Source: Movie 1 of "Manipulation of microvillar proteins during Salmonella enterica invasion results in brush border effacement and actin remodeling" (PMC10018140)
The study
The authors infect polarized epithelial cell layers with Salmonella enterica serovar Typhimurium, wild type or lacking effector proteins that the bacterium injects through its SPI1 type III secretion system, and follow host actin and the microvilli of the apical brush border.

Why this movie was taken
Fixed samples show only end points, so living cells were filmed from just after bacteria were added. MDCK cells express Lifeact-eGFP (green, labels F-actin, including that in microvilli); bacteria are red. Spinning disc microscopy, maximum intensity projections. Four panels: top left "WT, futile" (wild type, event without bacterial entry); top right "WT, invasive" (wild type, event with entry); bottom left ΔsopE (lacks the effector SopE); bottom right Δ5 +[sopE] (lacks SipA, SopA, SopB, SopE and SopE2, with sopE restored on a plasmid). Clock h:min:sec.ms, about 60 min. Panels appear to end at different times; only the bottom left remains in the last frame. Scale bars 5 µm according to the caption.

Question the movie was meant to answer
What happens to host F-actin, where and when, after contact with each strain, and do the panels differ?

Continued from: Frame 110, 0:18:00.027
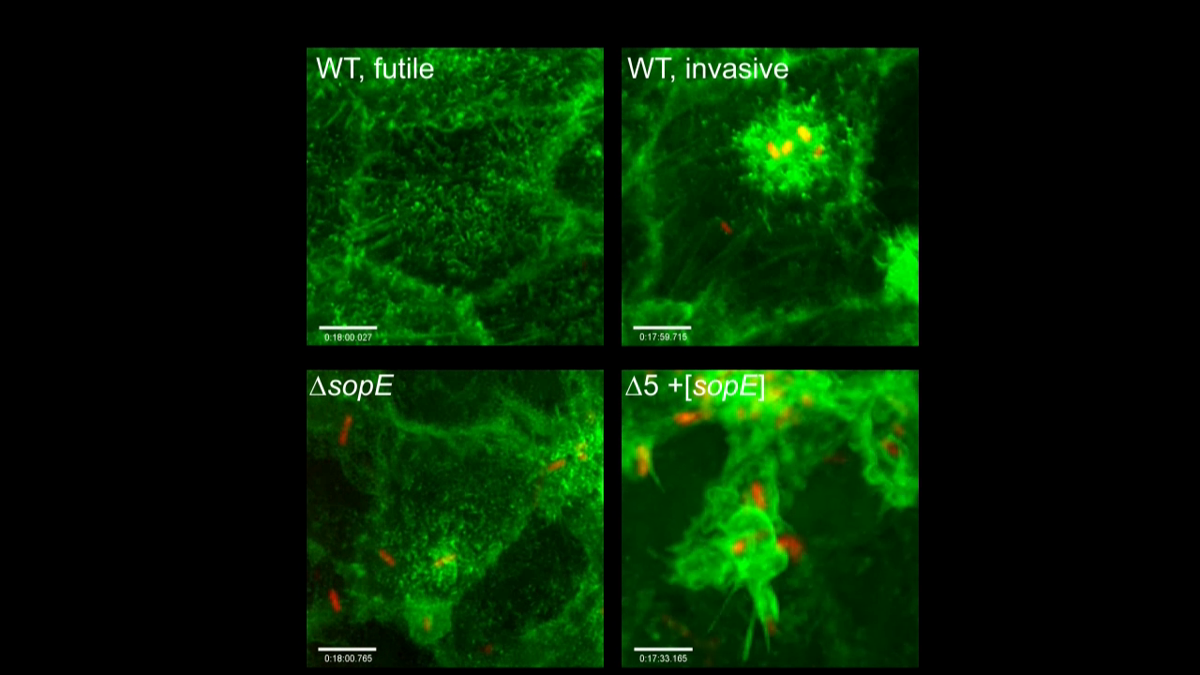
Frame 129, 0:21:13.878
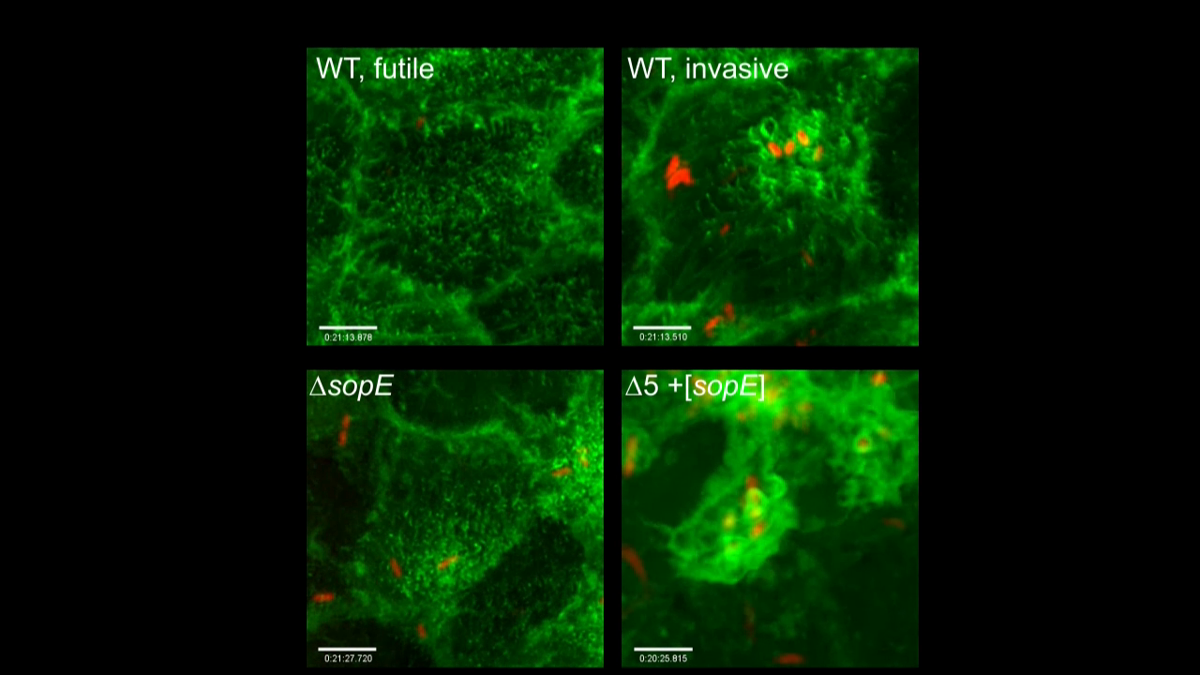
The host cell is taking apart its wild-type-induced ruffles, while SopE alone still sustains a large one. In the invasive panel, the dense F-actin opens from 18:27 into separate curved rods and small loops by 21:14, with the four bacteria still in formation. Branched assembly has probably stopped, leaving bundled filaments in elongated microvilli or shrunken folds. Stable positions without dense actin favor internalized bacteria, but firm surface attachment remains possible. The neighboring ruffle fades by about 19:50. Bacterial groups crossing the old site trigger no obvious new ruffle.

In ΔsopE, the late patch fades within about 1.5 min, leaving its bacterium and surrounding microvilli.

In Δ5 +[sopE], the spiked extension retracts between 18:25 and 20:09 into a rounded ruffle about 11 µm wide. Several bacteria now lie within its outline, some ringed by F-actin from 18:59, suggesting cups or enclosing folds. Persistent Rac1/Cdc42 signaling probably maintains it, perhaps because newly arriving bacteria renew SopE. The futile brush border is unchanged.

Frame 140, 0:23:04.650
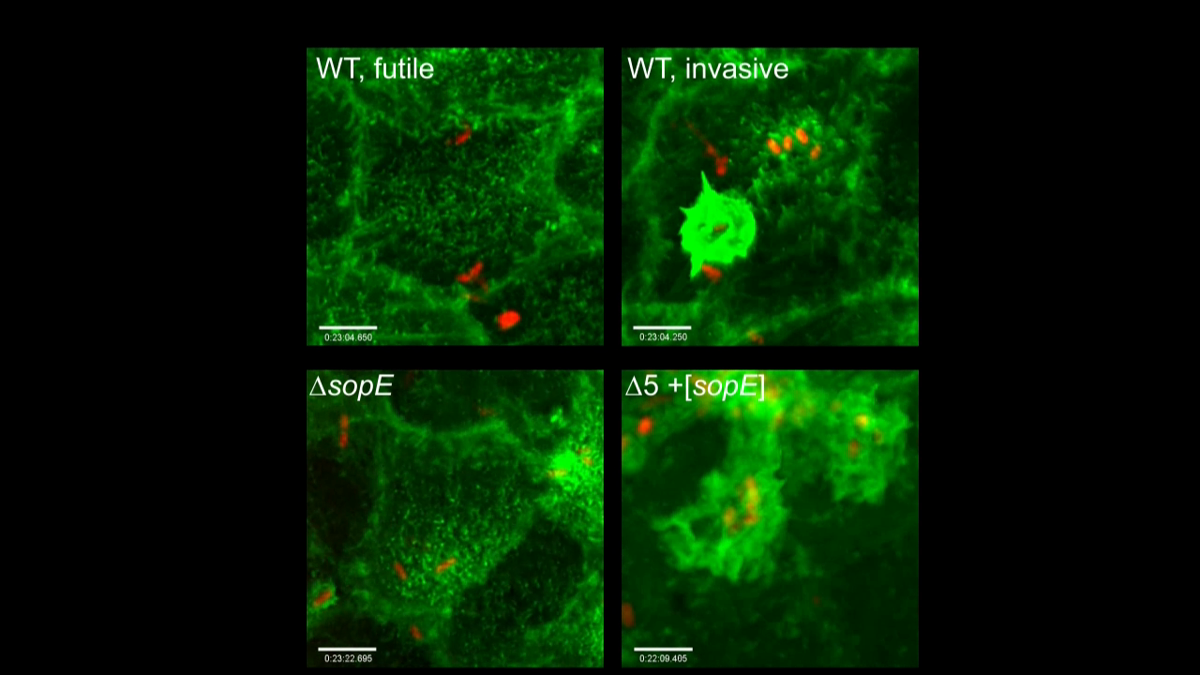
The wild-type-infected cell can still mount a full response while it dismantles its first ruffle. In the invasive panel, the bacterium that has sat on the bare surface since 6:28 still lacks F-actin at 21:14, has a small patch by 21:41, then lies in a spiky ring that widens from about 3.5 µm at 22:09 to 6.5 µm at 23:04. A silence of about 15 minutes followed by assembly within a minute points to slow effector delivery rather than slow actin. The bacterium stays at the dimmer centre, as expected if effectors injected there drive Rac1/Cdc42-dependent assembly outward, and another now touches the margin. Meanwhile the old site's rods shorten and fade around the same four bacteria. Shutdown is therefore local, not exhaustion of the cell; recycled actin from the old ruffle and lost microvilli may feed the new one.

In ΔsopE, an F-actin patch about 3 µm wide brightens beside junctional bacteria between 23:00 and 23:23, and another bacterium gains a thin F-actin outline, while microvilli persist. The Δ5 +[sopE] ruffle opens a side loop, frays and dims, still holding its bacteria. The futile brush border again survives passing bacteria.

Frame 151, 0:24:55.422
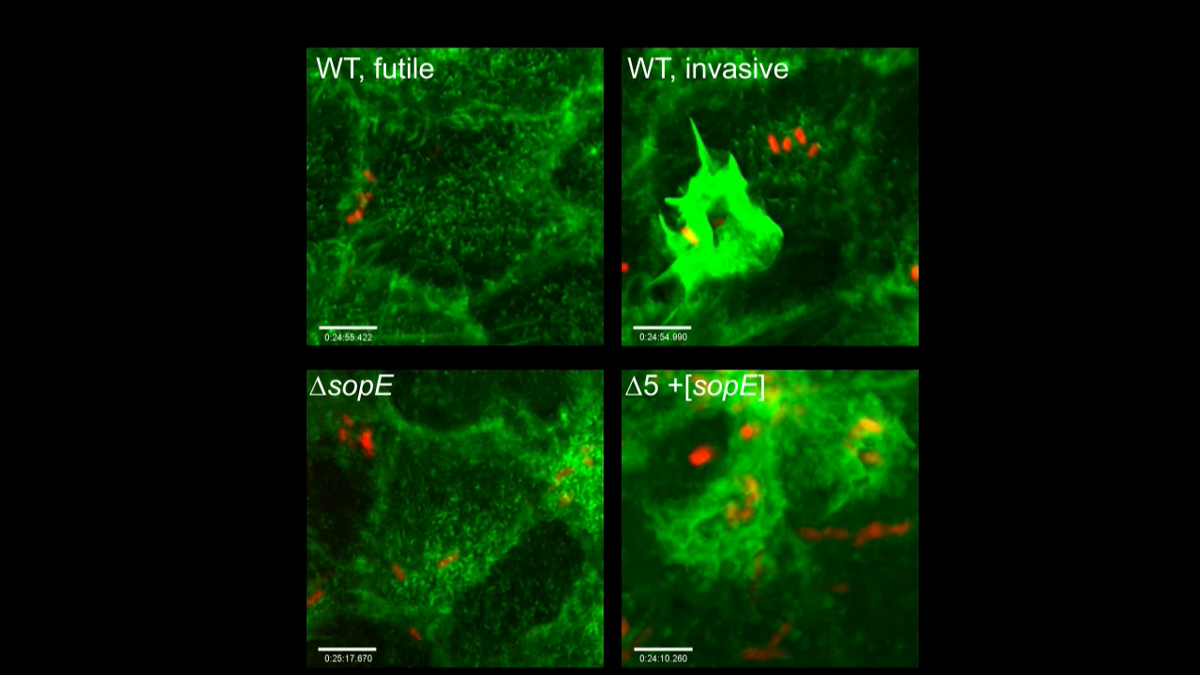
The second wild-type ruffle is now expanding outward from its founding bacterium and gathering a newcomer. In the invasive panel, its F-actin body widens from 6.5 to about 10 µm, becomes lopsided, and opens a dim gap around the bacterium, while one spike lengthens from about 2 to 4.5 µm. Rac1/Cdc42 probably drives branched sheets outward while bundled filaments extend the spikes. The bacterium touching its margin at 23:04 is gone by 23:32, but others arrive at 24:27 and one overlaps the F-actin at 24:55, possibly trapped in a fold. At the first site, F-actin fades further around the four stationary bacteria, so disassembly and assembly continue side by side in one cell.

In ΔsopE, the junctional patch disperses into a halo after 23:46, and the other bacterium's thin F-actin outline disappears by 24:55, extending the pattern of brief, local responses with microvilli spared.

The Δ5 +[sopE] ruffle softens into a dimmer meshwork that still holds bacteria. The futile brush border is unchanged.

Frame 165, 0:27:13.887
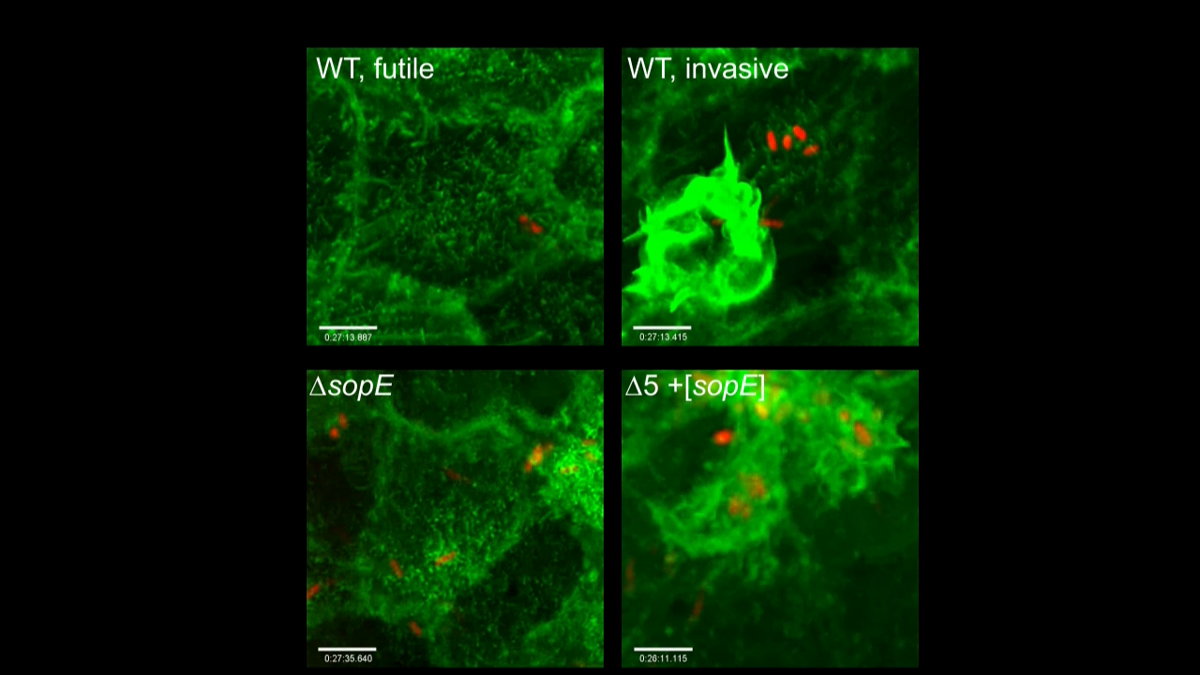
Wild-type Salmonella has driven its second ruffle from a dense mass into an open ring of folded sheets. In the invasive panel, F-actin spreads from about 10 to 12 µm; its lower side thins from 26:18 and opens by 27:13 into a dim basin bounded by a curved wall. Assembly has probably shifted outward while older actin behind it disassembles. Spikes turn over too: the long one is gone by 25:50, and a neighbouring peak extends in its place. The founding bacterium stays in its gap. The bacterium overlapping F-actin at 24:55 is no longer visible by 25:22, weakening my suggestion of trapping; another touches the margin only around 26:18. The first site's four bacteria remain as its actin fades further.

In ΔsopE, long-docked bacteria still raise no dome; new arrivals at the bright neighbouring cell's edge show no clear ruffle yet. The Δ5 +[sopE] meshwork retains bacteria but grows more spikes, so actin is still remodelling there. The futile panel's microvilli persist despite passing bacteria.

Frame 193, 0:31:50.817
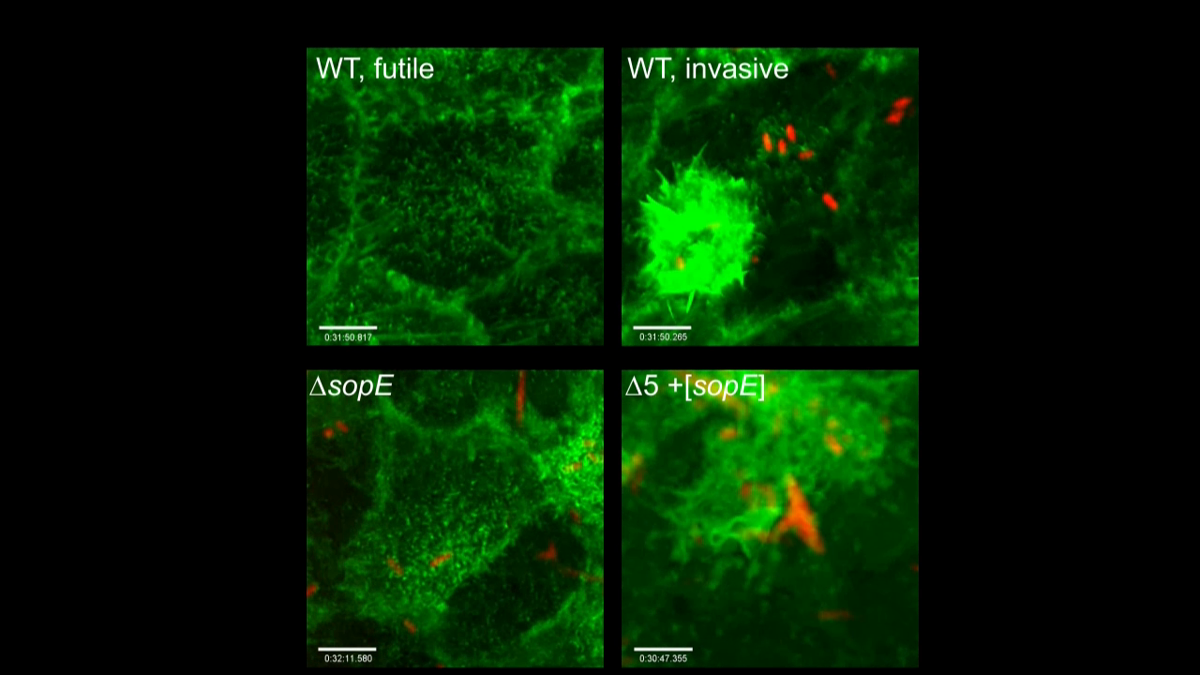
The host cell is now compacting its second wild-type ruffle, repeating the course of the first. In the invasive panel, the open basin refills with F-actin by 28:36, leaving a central gap that narrows to a slit by 30:55 and is nearly closed by 31:50. The folded walls become a bristly mass, shrinking only slightly, from about 12 to 11 µm across. Sheet extension has probably slowed while folds collapse inward, leaving bundled filaments as bristles. The founding bacterium dims to a speck within the F-actin, consistent with enclosure, though covering folds would look the same. A newcomer nearby holds its place from 27:41, turning through about 110° as if tethered at one point; by 30:55 it stops turning, yet gains no F-actin by 31:50. The first site's four bacteria remain.

In ΔsopE, long-docked bacteria stay without domes and arrivals near the bright neighbouring cell raise no clear ruffle; microvilli persist. In Δ5 +[sopE], a bright F-actin fold forms along the meshwork margin from 28:29 as bacteria reach it, so SopE-driven assembly still responds locally; the large wedge beside it probably records moving bacteria. The futile brush border is unchanged.

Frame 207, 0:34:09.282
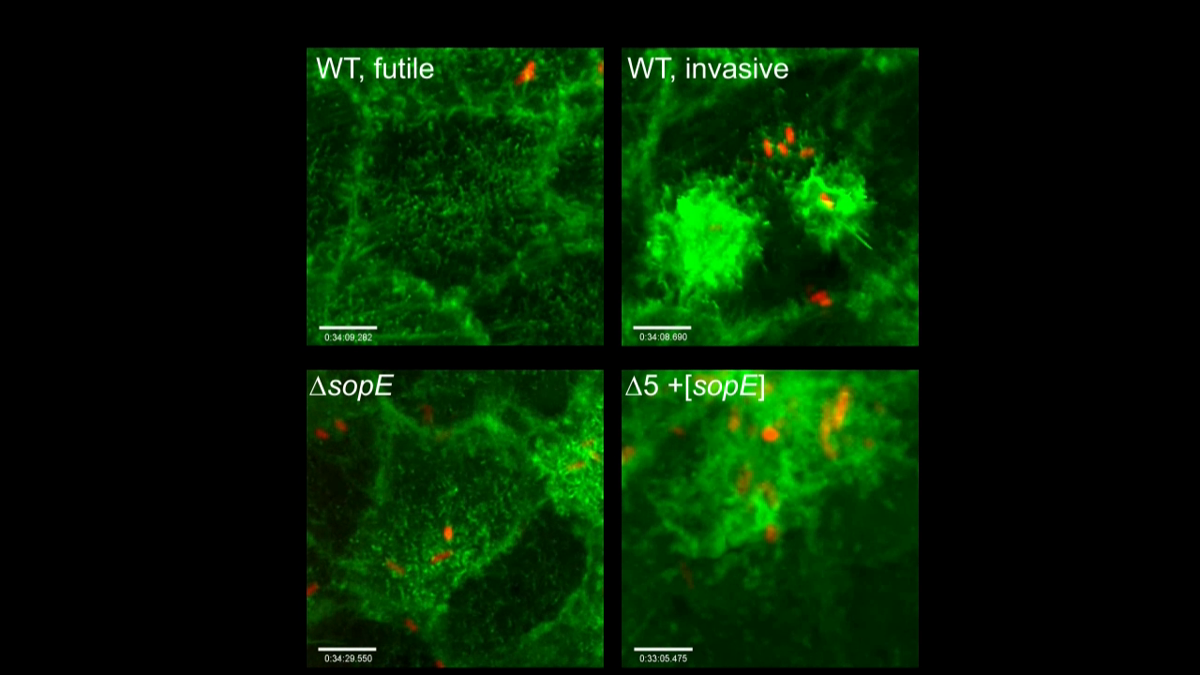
Wild-type Salmonella now founds another ruffle on the same host cell while the second is being taken apart. In the invasive panel, the tethered bacterium keeps the orientation it settled into by 30:55. Other bacteria crowd against it at 32:18, and a thin F-actin rim appears around it by 32:45. The rim becomes a ring about 3.5 µm wide by 33:13 and a folded, spiked ruffle about 7 µm wide by 34:09. The settled bacterium may have needed some two further minutes to inject enough effector to activate Rac1/Cdc42, or its visitors may have added some; either way the lag reflects attachment or delivery rather than a host unable to respond.

The second ruffle's slit closes by 32:18; its long spikes are lost by 33:13, and its margin breaks into short rods and puncta around a shrinking core. The first site's four bacteria stay put.

In ΔsopE, a bacterium docks beside the long-docked pair by 33:43 without a dome so far. The Δ5 +[sopE] meshwork persists with its bacteria, and the futile brush border withstands more passing bacteria.

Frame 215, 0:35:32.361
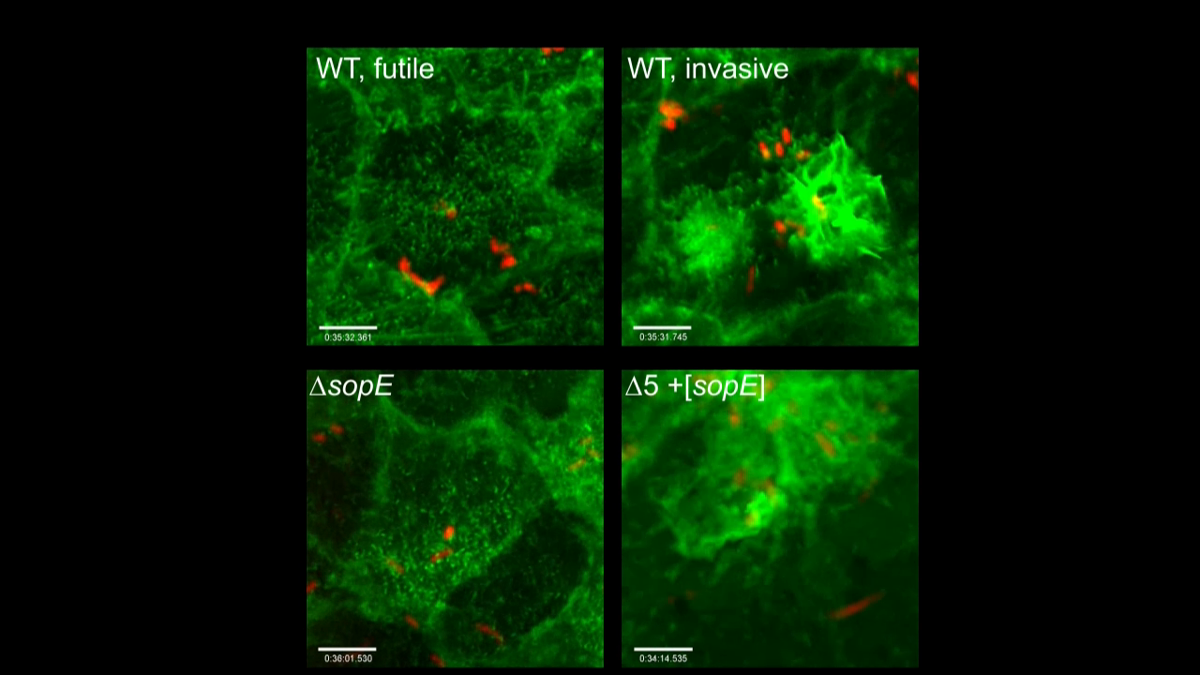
The host cell is building its third wild-type ruffle while dismantling the second, so branched-actin assembly is still controlled site by site. In the invasive panel, the new ruffle widens steadily from about 7 to 10 µm, and by 34:36 its rim has folded into tall curved walls around dim pockets. The founding bacterium stays at the edge of the central pocket, as if Rac1/Cdc42 activity, probably driven by injected SopE and SopE2, spreads outward from it. The ruffle body advances over the base of its long spike while the tip barely moves. Other bacteria reach the margin only at 35:32, too late to judge capture.

The second ruffle dims and shrinks from about 10 to 6 µm, keeping its bacterial speck; actin released there could feed the new one. The first site's four bacteria stay put.

In ΔsopE, the recently docked bacterium still raises no dome. In Δ5 +[sopE], F-actin brightens from 33:22 around a bacterium lodged at the meshwork edge, and by 34:14 it merges with a bright marginal fold, suggesting local renewal of signalling. The futile brush border persists despite several visitors.

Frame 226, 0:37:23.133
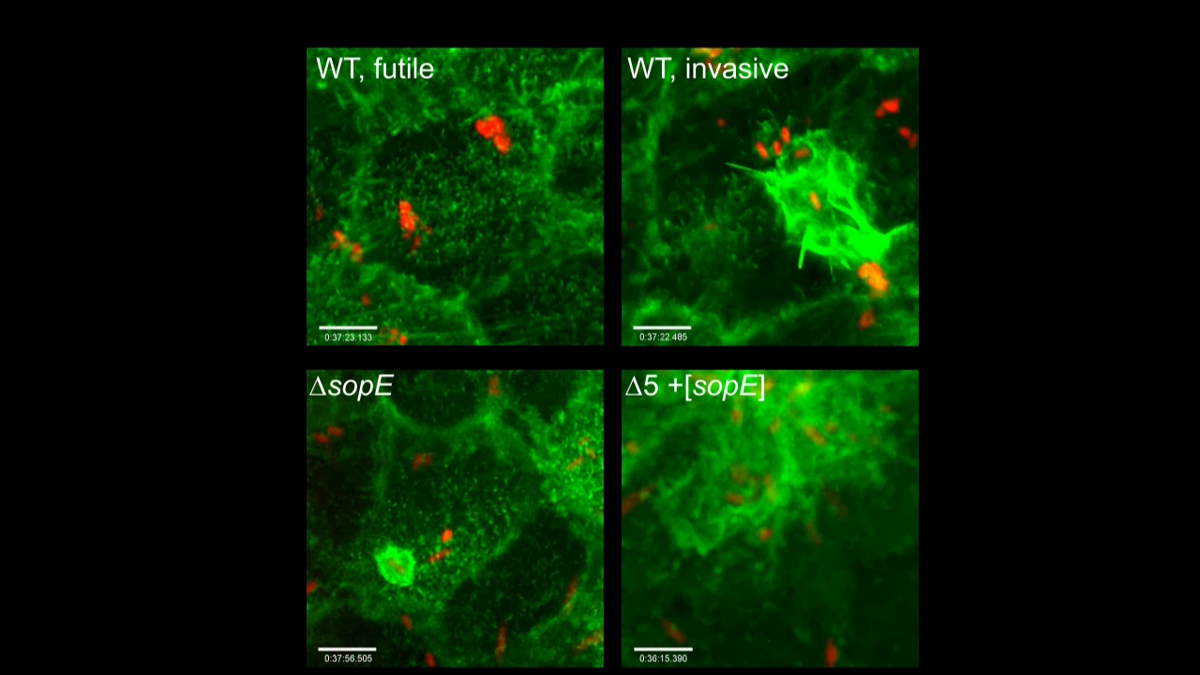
Wild-type Salmonella's third ruffle is now growing in one direction, stretching along the cell while the second collapses. In the invasive panel, its body lengthens from about 10 to 15 µm, mostly away from the second ruffle, and its far end becomes a dense F-actin mass. That end is already extending by 36:00 with no bacterium near it; a cluster appears beside it at 36:27 and touches it by 36:55, so the cluster probably did not start the extension, though its effectors could reinforce it. The founding bacterium stays in a dimming centre, consistent with assembly shifting outward. The bacteria at the margin at 35:32 are gone by 35:59, another contact without capture. The second ruffle fades to sparse rods around its speck.

In ΔsopE, a bacterium docked since about 6:30 finally responds: F-actin around it rises slightly by 36:24, forms a small patch by 36:47 and a compact dome about 3.5 µm wide by 37:56, again local with microvilli spared. Half an hour of silence shows how long delivery can fail without the bacterium leaving.

In Δ5 +[sopE], the brightening around bacteria fades by 35:24, so any renewal was brief. The futile brush border persists.

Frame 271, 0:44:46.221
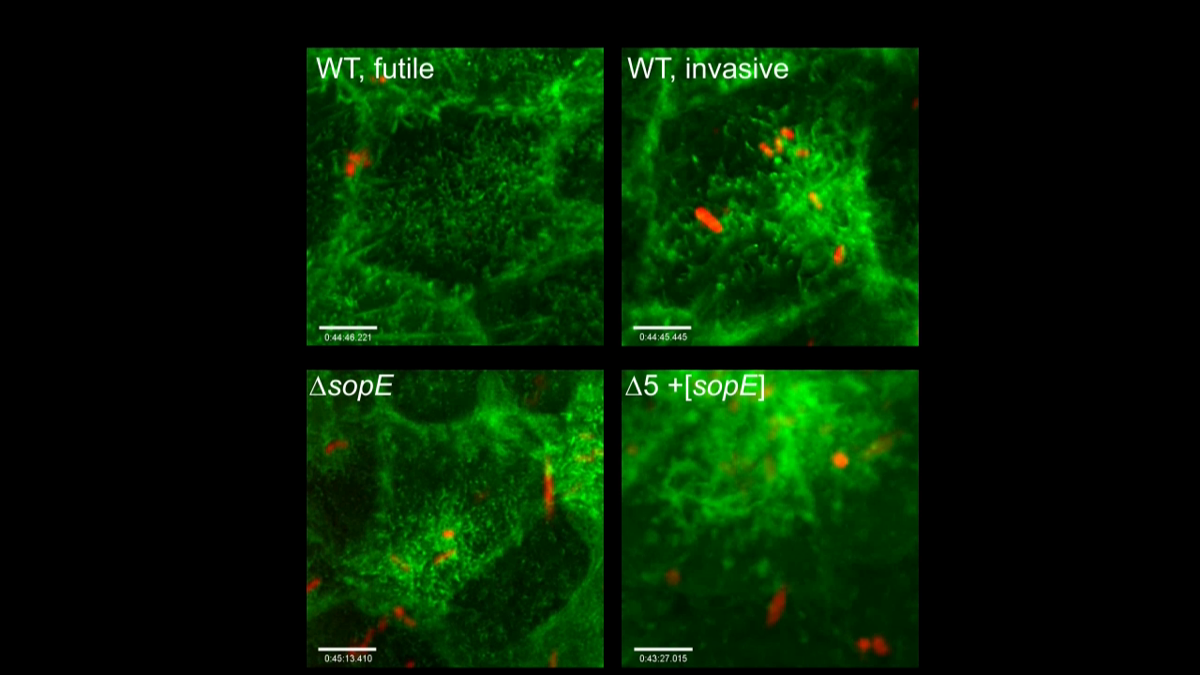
The host cell is dismantling its third wild-type ruffle and re-covering its surface with F-actin rods. In the invasive panel, the dense far end is lost by 39:41 and the spikes by about 41:04. The ruffle then dims into curved folds and, by 44:45, a diffuse mesh with short rods. Branched assembly has probably fallen, freeing actin for bundles. Across the previously bare surface, rods rise from about 0.45 per µm² at 38:45 to 0.6 by 44:17, near the original density of microvilli, but they are longer and more curved. They resemble the reticular F-actin that other work found replacing microvilli after ruffles retract (PMC11183102), so a rebuilt brush border need not follow. The founding bacterium and the first site's four hold position, whereas the cluster at the far end is gone by 41:04. A newcomer at the ruffle's lower edge since 41:32 shifts and turns without raising a ruffle.

In ΔsopE, the dome fades by 40:14 while a neighbouring docked bacterium gains one from 38:19, about 4 µm wide by 40:14 and gone by 41:46. Both leave bacteria among microvilli, so long-silent bacteria can still trigger brief responses. The Δ5 +[sopE] meshwork dims and frays, suggesting slow decline. The futile brush border persists.

